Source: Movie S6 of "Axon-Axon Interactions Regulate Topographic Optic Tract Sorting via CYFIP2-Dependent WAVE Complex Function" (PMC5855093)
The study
The authors ask how axons of retinal ganglion cells from the dorsal and ventral retina behave when they meet, and what the protein CYFIP2 and RNA-containing particles do in their growth cones (the motile axon tips). They use zebrafish and Xenopus embryos and cultured pieces of Xenopus retina.

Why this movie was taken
It follows RNA in a living Xenopus retinal axon in culture during a heterotypic contact, meaning that a dorsal growth cone meets a ventral axon or the reverse (which is not stated). Embryos were injected with Cy3-UTP, a fluorescent nucleotide that labels newly made RNA, seen as granules. Right: Cy3 signal, white on black. Left: a single brightfield snapshot showing the approximate cell outline; the granule signal appears to be overlaid on it as dark spots, so the cell outline itself does not update. Recording starts at contact and lasts about 10 min; the clock reads h:min:s.ms. Scale bar 5 µm.

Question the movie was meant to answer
How are RNA granules distributed in the axon and growth cone during a contact with another axon, and does this change over time?

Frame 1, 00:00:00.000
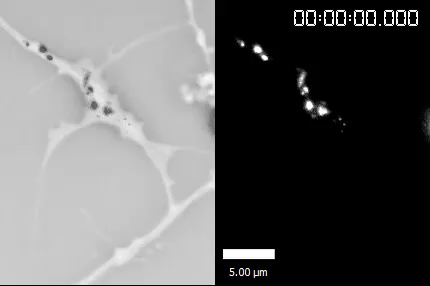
A retinal ganglion cell axon ends in a growth cone, and one of the growth cone's thin forward processes has just met another axon of the opposite dorsal-ventral class. A growth cone steers by remodelling actin at its periphery, while microtubules bring cargo into its centre. RNAs made in the distant cell body travel packaged with proteins as granules, and other work shows that motors carry them along microtubules and that local translation lets the tip respond to cues without the soma. CYFIP2 could link the two systems, since CYFIP proteins act both in the actin-regulating WAVE complex and, with FMRP, in translational repression. The experiment asks whether contact redistributes this RNA.

At contact, the Cy3-labelled RNA is unevenly distributed. Three granules lie in the axon shaft, and a larger group, including an elongated streak, fills the growth cone's central region, where microtubules usually end. The brightest bodies are about 1 µm across, so they are probably clusters rather than single particles. Only a few faint puncta lie ahead of them, and none is detectable in the contacting process or the side branches. RNA is therefore nearby, but still several micrometres from the contact. A single frame cannot show which granules are moving.

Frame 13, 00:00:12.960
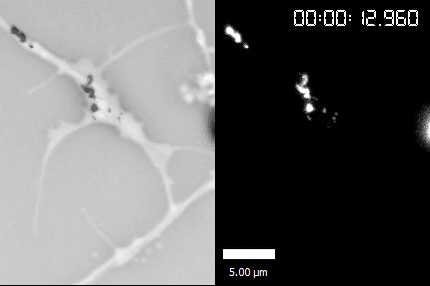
Within seconds of contact, some of the axon's RNA is moving away from the tip, while other RNA stays put. In the shaft, two large Cy3-labelled granules travel together toward the cell body, covering about 3 µm in 13 s (roughly 0.25 µm/s), apparently passing a smaller granule that hardly moves. In the growth cone, the most distal bright body loosens and shifts back past a nearly stationary granule to join the chain behind it, leaving a small punctum near its old position. This supports the earlier reading that the large bodies are clusters.

Because neighbouring granules behave differently, stage drift or bulk movement of the axon is unlikely. The speed and the coherent runs suggest motor transport, probably by dynein on microtubules; actin retrograde flow is usually slower. The faint distal puncta also edge back, and none enters the contacting process. Without a pre-contact recording, this could be ordinary traffic rather than a response to contact.

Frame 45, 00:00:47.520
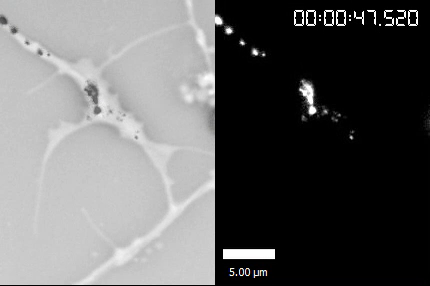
The RNA traffic turns around, so the early rearward run was not a sustained clearing of RNA from the tip. At 0:21–0:24 a faint Cy3-labelled streak, starting beside the small shaft granule, runs about 3.7 µm to the central chain at roughly 1 µm/s, fast enough to point to kinesin on microtubules. It joins one arm of the Y into which the chain has briefly opened. The two large granules keep moving toward the cell body until about 25–30 s; then shaft granules edge forward again, the small one by about 1 µm. At 0:43 a granule leaves the front large body and heads forward, so five now occupy the visible shaft, at least one by splitting.

The chain then draws together and joins the distal body. Ahead of it, more faint puncta show after a focus change at about 0:33 that brightens all granules, so some may simply have come into view. A leading pair nevertheless advances about 2 µm in 12 s before slowing, perhaps along microtubules reaching toward the contacting process. The reversals fit granules carrying opposing motors. The pair remains roughly 7–8 µm from the contact, and without a pre-contact record its cause stays open.

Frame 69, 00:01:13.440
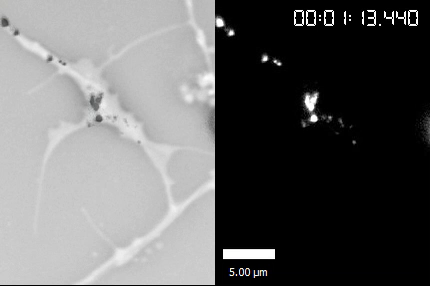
The RNA keeps moving forward, but in steps. A shaft granule runs about 1.5 µm toward the growth cone in some 4 s (about 0.35 µm/s) and catches up with the granules ahead. The group stays briefly unresolved, then separates, and a small pair creeps on toward the growth cone. A short run ending in a pause fits motor transport, probably kinesin-driven. The two large granules nearer the soma barely advance, so the shaft supply is selective.

In the growth cone's centre, the chain shortens to about 2 µm, mostly by its rear drawing forward, and its tail forks again; RNA is being packed here rather than dispersed. The distal body and leading punctum both shift forward by 0.6–0.8 µm, slowly enough that central-domain advance or slight drift could explain it. The leading pair separates: the front granule creeps on while its faint partner stalls and edges back. RNA remains about 7 µm from the contact, with none detectable in the contacting process.

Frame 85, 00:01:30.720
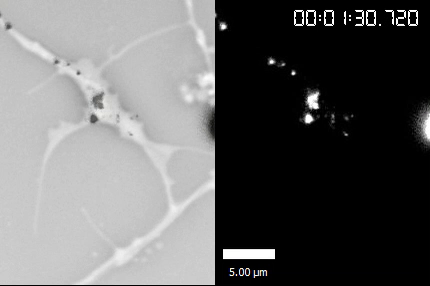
The axon moves RNA both ways at once, and the contact still draws none into the contacting process. In the shaft, the front granule of the small pair breaks from its partner and runs about 1.2 µm toward the growth cone in 3 s (roughly 0.35 µm/s), then creeps; the granules behind follow slowly. Another run-and-pause at this speed again suggests kinesin-driven transport. The two large granules behind drift 0.8–1 µm toward the soma, so cargoes on the same stretch of axon are regulated individually.

Near the tip, the leading punctum gives up its advance. It holds for about 5 s, slips back roughly 1 µm in 6–7 s, merges with a fainter punctum and stalls, now about 8 µm from the contact. Dynein could pull it back, but actin retrograde flow is a closer rival at this slower pace. In the central domain, the forked chain becomes more compact and separates from the distal body, which moves sideways about 0.5 µm and probably takes in a faint neighbour.

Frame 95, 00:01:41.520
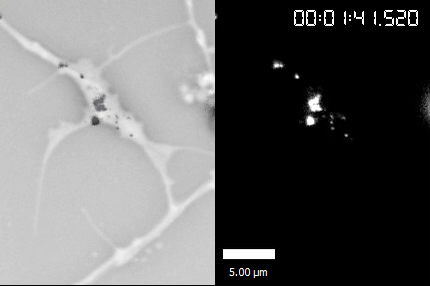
The growth cone's RNA traffic mostly slows, while a retrograde run continues in the shaft. The trailing large Cy3-labelled granule covers just over 1 µm toward the soma in about 5 s (roughly 0.2 µm/s), reaching the edge of view; its partner seems to have left. This matches the rearward runs just after contact and again suggests dynein.

The other shaft granules and the central RNA bodies creep forward only 0.3–0.5 µm, and in the small shaft group the gap between the rear granule and its faint partner halves. The leading punctum ahead barely shifts, so simple stage drift does not explain the creep; slow advance of the central domain might.

Near the tip, a faint punctum appears about 0.5 µm ahead of the leading one, probably separating from that recent merger, though a focus change could reveal it. A diffuse streak behind resolves into three puncta in a row, perhaps lined along one cytoskeletal track. The RNA remains 7–8 µm from the contact, so proximity to the other axon has not yet drawn in detectable granules.

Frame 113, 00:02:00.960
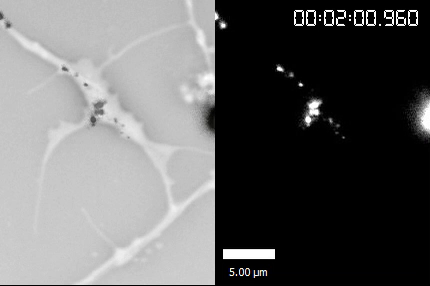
The axon brings back RNA it had just sent toward the cell body, so the rearward run was another reversible excursion. A large Cy3-labelled granule returns from the edge of view and moves about 1 µm toward the growth cone over 19 s, followed at the end by a second, probably its partner. At about 0.05 µm/s on average, this is much slower than the earlier runs; opposing motors, or kinesin with frequent pauses, could explain it. Farther forward, the front shaft granule gains about 0.9 µm in two steps, and a faint partner pulls ahead of the rear one.

In the central domain, the distal body shifts back about 0.5 µm in 3 s to rejoin the chain, shedding faint material, then creeps back to nearly its old position. This exchange again supports loose, remodelling clusters. Near the tip, the leading punctum rejoins the faint one ahead by 1:51, stalls, then slips back slightly and dims. Detectable RNA still stops about 8 µm short of the contact.

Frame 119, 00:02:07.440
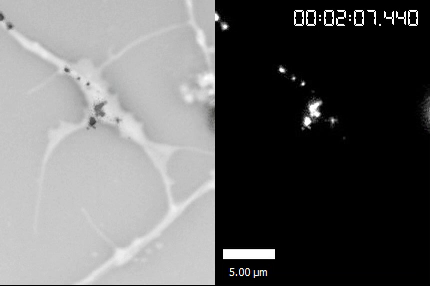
The growth cone gathers its scattered forward RNA into one small body, extending to this sparse population the packing seen earlier in the central domain. Of the three faint Cy3-labelled puncta lined up ahead of the central cluster, the most distal slips back about 0.8 µm in 3 s (roughly 0.25 µm/s), and by 2:04 all three are one brighter, irregular body that hardly moves afterwards. The brightening favours merger over loss of focus. The pace suits dynein better than actin retrograde flow, and joining at one spot could mean docking on a shared track or granules sticking together. The leading punctum stays put, so the tip is not being swept rearward as a whole; it is only faintly detectable, still about 8 µm from the contact.

In the shaft, a faint granule between two brighter ones steps about 0.5 µm toward the growth cone in 2 s, then stalls, while the others creep. In the central domain, a gap reopens between the chain and the distal body.

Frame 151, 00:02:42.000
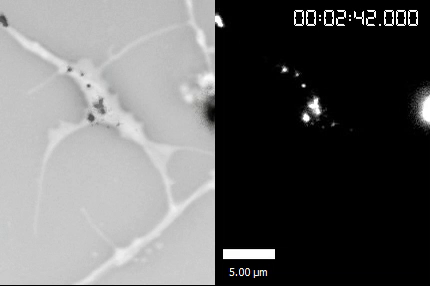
The axon's large RNA cargoes make another round trip, while the gathering near the tip proves short-lived. The two large Cy3-labelled granules in the shaft advance about 0.5 µm and converge by 2:19, then reverse. The front one drops back at least 1 µm in about 5 s between 2:25 and 2:30 (0.2 µm/s or more), to the edge of view or beyond. By 2:42 two joined granules sit just inside that edge. Repeated switching on this stretch again suggests kinesin and dynein acting on the same cargo.

Forward supply continues in a smaller form: from 2:36 a faint granule enters from the soma side and runs more than 6 µm at about 1 µm/s, coming up behind the smaller shaft granules by 2:42, while these mostly hover. Ahead of the central cluster, the newly formed body shifts about 0.5 µm, then thins and dims from 2:19, leaving faint puncta. Its RNA probably separated again, although a focus change could contribute. The old leading punctum disappears and a very faint one shows by 2:42, still about 8 µm from the contact. In the central domain, the distal body rounds up and, after 2:30, slips back about 0.5 µm toward the chain.

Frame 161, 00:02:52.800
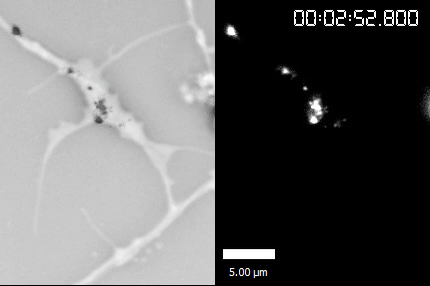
The axon turns its large RNA cargoes forward again, completing another rear-and-return excursion. The two joined Cy3-labelled granules at the soma-side edge advance about 1.6 µm toward the growth cone at a steady 0.15 µm/s, tightening into one compact body with a faint fringe. This return is about three times faster than the one before 2:01, so forward speed is not fixed for these cargoes; fewer pauses or less dynein opposition could explain it. The small granules ahead stay nearly still until the last 2 s, so bulk axon movement cannot explain the run.

In the central domain, the distal body moves sideways and slightly forward by about 0.8 µm, mostly after 2:45, and closes on the chain, which breaks into smaller lumps. This again fits loose, rearranging clusters. Near the tip, the very faint leading punctum is lost from view, while another emerges just ahead of the remaining group after 2:47. Detectable RNA now stops about 9 µm from the contact.

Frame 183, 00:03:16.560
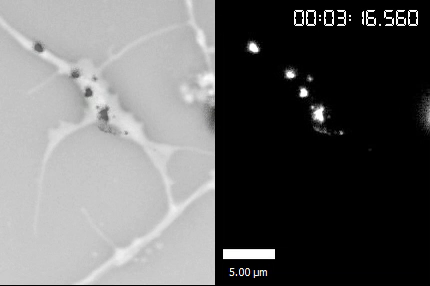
The growth cone now exports one of its own large RNA bodies rearward while sending a trace of RNA toward the contact. The Cy3-labelled distal body pulls away from the front of the central cluster, moving about 1.3 µm in 3 s (0.4 µm/s) to the chain's side by 3:00, then creeps. Between 3:14 and 3:15.5 it turns up another 1.1 µm toward the soma in one step. The other granules shift about 0.3 µm forward in that same step, so the recording probably jumps here; the body's opposite direction is real, its speed unknown. The early run suggests dynein. A small granule nearby also moves back about 1 µm after 3:04.

The large shaft granule keeps advancing, by about 2.6 µm including that step, probably kinesin-driven. From 3:08 a faint granule overtakes it toward the growth cone at up to about 1 µm/s, so small cargo can travel far faster than large on the same stretch.

Ahead of the cluster, faint puncta form a curved row, perhaps along a bent microtubule. One punctum separates by 3:12 and, if it is the same particle after the jump, lies about 2.3 µm farther on at about the base of the contacting process. At roughly 6 µm from the contact, this is the closest detectable RNA yet, but it is one very faint particle and could be exploratory traffic.

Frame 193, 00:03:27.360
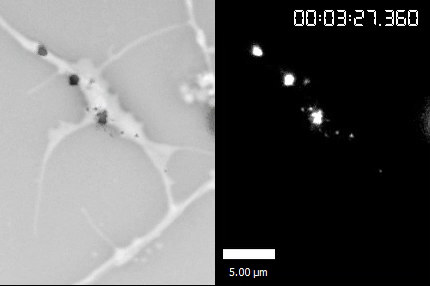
The growth cone now sends RNA into the process that touches the other axon, the first detected there. The faint leading punctum steps about 0.8 µm forward by 3:19, pauses and dims. If it is the same particle, it then runs about 1.6 µm between 3:24 and 3:27 (0.5 µm/s), stopping about 4 µm from the contact. Kinesin on a microtubule entering this process could carry it, but one faint particle does not show that contact recruits RNA. Behind it, the curved row breaks into separate puncta, and the front one advances about 1 µm.

Most of the bright RNA does not follow. The body exported from the central cluster pauses, then from 3:20 runs rearward about 1.2 µm at 0.2 µm/s, probably dynein-driven. It meets a slowly advancing granule, and by 3:27 they form one compact, bright body, either merged or overlapping. As they meet, a faint punctum appears beside them and runs back to the central cluster at 0.4 µm/s, perhaps shed from the exported body. The large shaft granule slows to a creep.

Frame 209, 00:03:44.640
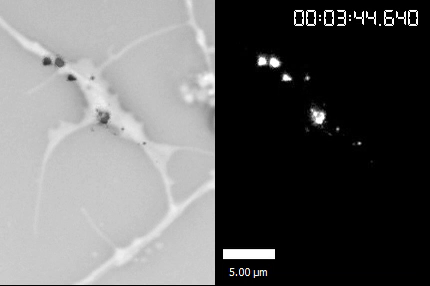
The contact does not hold RNA in the contacting process. The faint leading Cy3-labelled punctum stays about 4 µm from the contact until roughly 3:32, then slips back about 1.2 µm to the process base, fastest after 3:36 (0.2 µm/s). Dynein or actin retrograde flow could carry it. The brighter punctum behind it steps forward about 1 µm meanwhile, so the tip's RNA is not swept back as a whole.

The compact body in the shaft comes apart, so the earlier meeting was overlap or brief docking, not lasting fusion. One granule stays put while the other, probably the exported body, runs about 2 µm toward the soma at 0.3–0.4 µm/s, suggesting dynein. By 3:36 it meets the large shaft granule; they blend, then separate by 3:44, either having passed or rebounded. A fainter granule runs 1.6 µm toward the central cluster, then reverses at about 0.45 µm/s, again fitting opposing motors.

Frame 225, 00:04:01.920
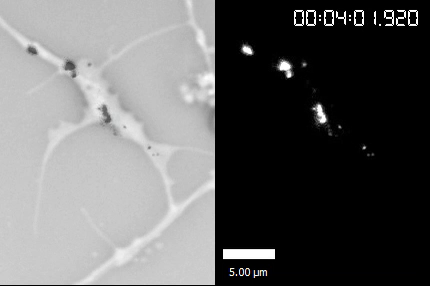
The axon keeps sorting its large RNA cargoes in opposite directions. In the shaft, the rear Cy3-labelled granule of the touching pair sits still until about 3:56, then runs 1.8 µm toward the soma by 4:02 (about 0.35 µm/s), probably dynein-driven after a long pause. Its neighbour meanwhile creeps about 1 µm forward and comes up against a nearly stationary smaller granule. Departure in these directions favours the view that the exported body and the large shaft granule passed each other, though their identity was lost while they overlapped.

In the central domain, the rounded cluster stretches by 3:50 into a lumpy body about 2 µm long, aligned with the axon, perhaps drawn out along parallel microtubules.

Near the tip, the faint leading punctum disappears from the process base. Another appears farther back by 3:50 and may be the same particle. The brighter punctum advances about 0.6 µm, and by 4:02 two faint puncta lie ahead of it, roughly 5 µm from the contact. RNA keeps sampling this region without detectable accumulation.

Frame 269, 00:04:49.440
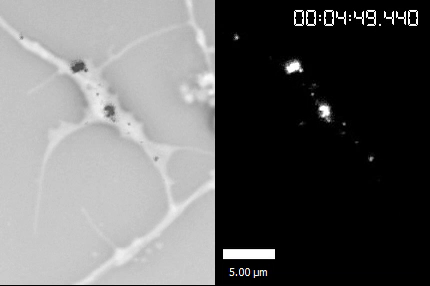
The growth cone again sends a trace of RNA into the contacting process. A very faint Cy3-labelled punctum emerges ahead of the leading one by 4:33 and, if it is one particle, advances about 1.7 µm by 4:49, to about 3 µm from the contact, the closest yet. Actin retrograde flow would oppose this advance, so slow or interrupted kinesin transport is more likely. The brighter punctum behind stops about 5 µm short, so entry remains sparse.

In the shaft, the rear granule continues toward the soma at about 0.35 µm/s, then leaves view after 4:18. A smaller granule enters by 4:42 and runs about 2.5 µm forward at a similar speed. The other shaft granules coalesce into one body by 4:18; a thin tail on its soma side, perhaps RNA drawn along a microtubule, disappears after 4:33.

The central cluster loosens into lumps, then compacts by 4:49. A faint punctum beside it shifts into the base of a side branch, so RNA's outward sampling is not exclusive to the contacting process.

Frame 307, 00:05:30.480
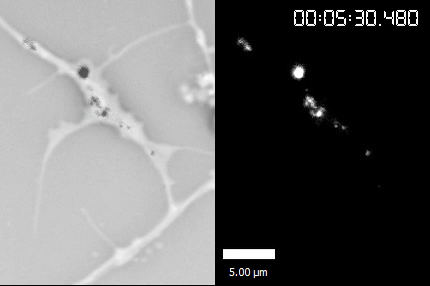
The shaft's large RNA body now works as a relay, taking in granules and releasing others in both directions, while the central store loosens. A small Cy3-labelled granule runs about 3.5 µm toward the growth cone between 4:56 and 5:03 (0.5 µm/s, probably kinesin-driven), then slows and joins this body by 5:10. The body rounds into a compact sphere by 5:24. As it does so it sheds a granule from its rear, which runs about 4 µm toward the soma between 5:17 and 5:25 (0.5 µm/s, suggesting dynein), and a fainter one forward that reaches the central cluster by about 5:27. From 5:24 two fresh granules enter from the soma side; the first meets the shed one, and two lie behind the sphere by 5:30.

The central cluster stretches rearward by 5:03 and breaks into a lumpy, two-lobed chain, while the brighter punctum near the tip shifts back only about 0.5 µm. This suggests pulling along microtubules rather than whole-tip retraction. The side-branch punctum is lost after about 5:20.

The faint punctum in the contacting process fades by 5:03. A very faint one reappears at 5:22–5:24, about 1.5–2 µm from the contact, the closest yet. It may have come from a partner seen beside the leading punctum at 5:16, but such weak signal still indicates sampling, not accumulation.

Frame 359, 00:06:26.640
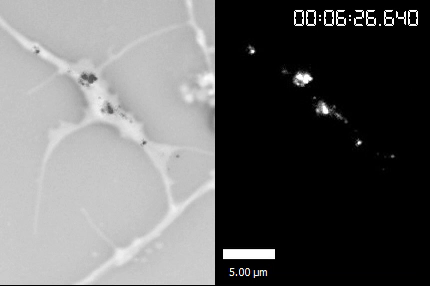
The axon sends fresh RNA from the shaft to the growth cone's tip. A Cy3-labelled granule on the soma side runs about 4 µm at 1 µm/s and joins the compact shaft body at 5:36. By 5:39 a granule leaves the body's front and enters the central cluster by 5:45. At 5:49 a bright, elongated granule emerges ahead of the cluster and runs about 4.5 µm to the tip by 5:56 (0.6 µm/s), where it joins the fading tip punctum. These may be one cargo in relay, though identity is lost inside each body; the pace points to kinesin. The granule pushes on about 1.3 µm by 6:12, then returns nearly 2 µm by 6:18.

The deeper foothold is lost meanwhile: the very faint punctum in the contacting process slips back from about 2 to nearly 4 µm from the contact. If it is one particle, its 0.03 µm/s fits actin retrograde flow better than a dynein run. By 6:26 a clearer punctum lies at the side-branch base, so outward sampling still does not favour the contact.

The shaft body becomes lobed, stretches to about 2 µm by 6:16, then partly gathers. Behind, a faint granule advances about 3.5 µm and stalls before reaching it. A brighter one enters and runs about 3.5 µm at 0.3 µm/s before slowing, so soma-side supply continues.

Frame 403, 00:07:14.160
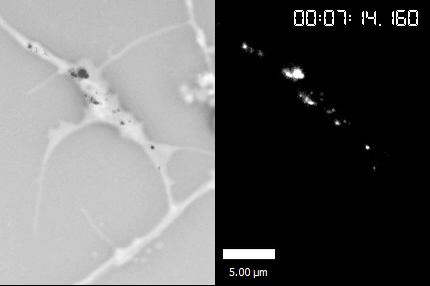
The growth cone's RNA shifts mainly toward the soma, while new RNA races in from the soma and one tip granule turns back toward the contacting process. The brighter tip punctum slips back about 1.3 µm by 6:58 (0.04 µm/s, compatible with actin retrograde flow) and meets a Cy3-labelled granule that emerged ahead of the central cluster. They then part: one runs about 2.2 µm forward, initially near 0.2 µm/s, while the other backs off. They may have rebounded or simply passed each other.

In the shaft, a granule enters at 7:01, passes a slower one and joins the shaft body by 7:08, covering nearly 8 µm at about 1.2 µm/s, drawn out into a short streak for part of the way. Kinesin on a microtubule fits this pace. The shaft body meanwhile sheds material from its rear lobe, which moves toward the soma from 7:03, as does the granule farther back.

The central cluster loosens by 6:42, then draws back about 1.7 µm, mostly after 6:58. The shaft body shifts back only about 0.7 µm, so uniform drift cannot explain this, although central-domain retraction might contribute.

In the side branch, faint RNA dims at 6:40, reappears slightly farther out by 6:45 and persists until about 7:13. A faint punctum also lies in the contacting process, about 4 µm from contact, so sampling continues in both.

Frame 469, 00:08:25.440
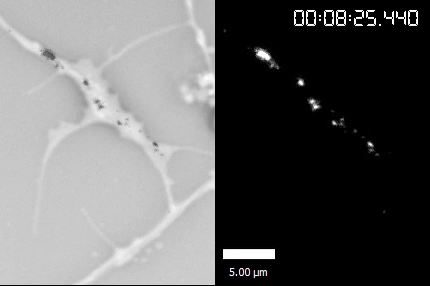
RNA reaches the contact for the first time, but only as a trace, while the largest RNA cargo leaves toward the soma. A very faint Cy3-labelled punctum advances to about 3 µm from the contact by 7:32 and waits there until 7:58. After a short gap it shows 1.6 µm away at 8:05 and covers the rest by 8:18 (about 0.1 µm/s), ending slightly past the outlined contact by 8:24. The outline is a fixed snapshot, so the true contact may have shifted. This is arrival, not yet accumulation.

The shaft body also feeds the tip. From 7:28 a granule leaves its front, passes beside the central cluster as a short streak and is ahead of it by 7:39. It then slows to about 0.1 µm/s and by 8:13 joins the dimmed tip granule, about 9–10 µm from where it began, leaving a small group 5–6.5 µm from the contact. Kinesin with more frequent pauses in the growth cone could explain the slowing.

The bright shaft body itself holds until 7:38, then moves rearward, fastest after 7:49 (about 0.2 µm/s, suggesting dynein). It stretches to 3 µm as it meets a granule coming from the soma side, leaves its front lobe behind, then compacts. The central cluster barely moves, so the whole axon is not retracting.

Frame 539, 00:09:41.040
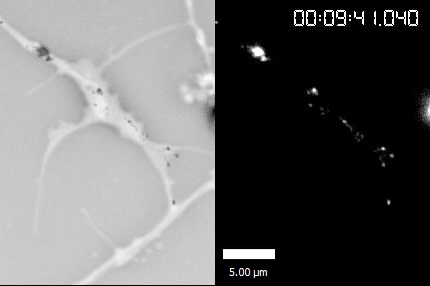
The axon now delivers a clear RNA granule to the contact, and the granule comes from far back rather than from the waiting tip group. The central cluster stretches by 8:38; from 8:43 part of it streams toward the soma, past the lobe left in the shaft, and later joins the largest cargo, while small puncta remain in the central domain. At 8:53 a short Cy3-labelled streak leaves this rearward material in the opposite direction. It threads forward through the central remnants, pauses among the puncta ahead at 8:58–9:01, and joins the tip group by 9:05. If it is one particle throughout, it enters the contacting process after 9:12 and reaches the contact by 9:28, about 16 µm in 35 s (0.5 µm/s on average with pauses, faster in bursts). It then stays within about 0.4 µm until 9:41. Advance against expected actin retrograde flow suggests kinesin on a microtubule entering the process; the stop could be docking or the track's end.

The faint trace that had arrived earlier is lost by about 8:52, so the new granule is a fresh delivery. The tip body compacts by 8:50, then disperses into several puncta around the bases of the contacting process and side branch. One lies outside the fixed outline, so the membrane has probably moved.

The direct run fits contact-driven recruitment, but similar shaft-to-tip runs had stopped short before, and one granule without a pre-contact control cannot prove it.

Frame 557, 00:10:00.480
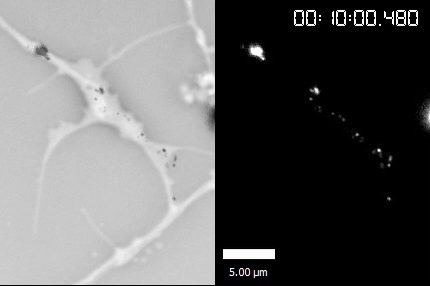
The growth cone ends the recording with RNA still near the contact, although its hold there loosens slightly. The Cy3-labelled granule edges back to about 0.7 µm from the contact by 9:54, then pauses, dimming by 10:00. That pace (about 0.03–0.05 µm/s) fits actin retrograde flow or slight retraction of the process better than a dynein run; focus loss or bleaching could explain the dimming. The central remnants and the largest shaft cargo hardly move, so this is not whole-axon drift.

The tip group, 4–6 µm from the contact, still gains RNA: between 9:41 and 9:47 material from the trail behind runs about 4 µm into it at 0.7 µm/s, probably kinesin-driven. A streak in that trail condenses into a punctum that slips back about 0.6 µm by 9:50, then separates into a small row.

Over ten minutes, the last 7 µm before the contact has gone from no detectable RNA in the first three minutes to roughly a tenth of the signal in view. The central store has fallen to a small fraction while shaft signal stayed similar, so uniform bleaching cannot explain the shift. Repeated two-way sampling with a late net gain at the tip describes this better than steady recruitment. Neither contact dependence nor translation is tested here.

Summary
A retinal axon supplies its growth cone with RNA packaged as granules, probably carried both ways by kinesin and dynein on microtubules. At contact (0:00), the Cy3-labelled RNA lay in the shaft and central domain, with only faint puncta ahead. Large granules shuttled at roughly 0.05–0.45 µm/s, repeatedly joining and coming apart, while smaller ones made quick forward runs of about 1 µm/s (0:21, 2:36, 5:33, 7:01). In other work on retinal axons, forward β-actin mRNA runs average 0.8 µm/s and Cy3-RNA behaves similarly (PMC6139529).

A faint punctum reached the base of the contacting process by 3:16 and entered it by 3:27, but RNA there came and went. By 5:24 a compact body sat in the shaft; granules joined it from the soma side and others left it, and apparent relays carried RNA to the tip by 5:56 and again by 8:13. From 7:38 this largest cargo moved rearward. A trace reached the contact at about 8:18 and was lost by 8:52. A clearer granule, traceable from the shaft side of the central cluster at 8:53, arrived by 9:28. By 10:00 sparse puncta trailed from the central domain to within 0.7 µm of the contact, while the brightest cargo sat in the shaft.

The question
Partly answered. The distribution is uneven and changes over time. For the first three minutes no RNA is detectable within 7 µm of the contact. At 3:16 a faint punctum is at the process base, at 5:30 a trace lies inside it, and at 10:00 a granule lies near the contact with a group 4–6 µm behind, together roughly a tenth of the signal in view. The central store shrinks while the shaft's signal stays similar, so bleaching alone cannot explain this. RNA therefore extends distally during contact through reversible excursions with a late net gain. Whether contact causes this is not answered: this is one axon without a pre-contact or homotypic control. The fixed outline makes late distances approximate, faint RNA could be missed, and brief jumps in the recording (near 0:33 and 3:15) make some speeds uncertain. The label marks RNA in general, including ribosomal RNA (PMC5563073).

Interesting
1. Large bodies merge, stretch and split (3:27–3:44, 5:10–6:16), and the shaft body acts like a relay (5:17–5:45, 7:28). They could be granules held together loosely or riding a shared organelle; RNA granules associate with late endosomes in retinal axons (PMC6333918). Remodelling is fairly certain, its basis is a guess. Test: co-image Rab7 and an RNA-binding protein, then disrupt their attachment.

2. The fastest forward cargoes were small and often streak-like, and only small granules entered the contacting process. Streaks could be motion blur, or relatives of the longer, faster "RNA worms" reported in these axons (PMC6139529). Release of small cargo from large bodies might be the step that lets RNA enter thin processes. The size pattern is moderately certain. Test: image faster, with microtubules labelled, and relate granule brightness to entry in many axons.

3. The clearest delivery began far behind the tip and passed a waiting tip group, whereas earlier shaft-to-tip runs stopped short. Contact might by then have opened a microtubule path into the process; other work saw peripheral movement of the RNA-binding protein Vg1RBP on cell contact (cited in PMC6139529). Low confidence: it happened once. Test: compare entry and microtubule invasion in homotypic, heterotypic and contact-free axons, with and without CYFIP2.

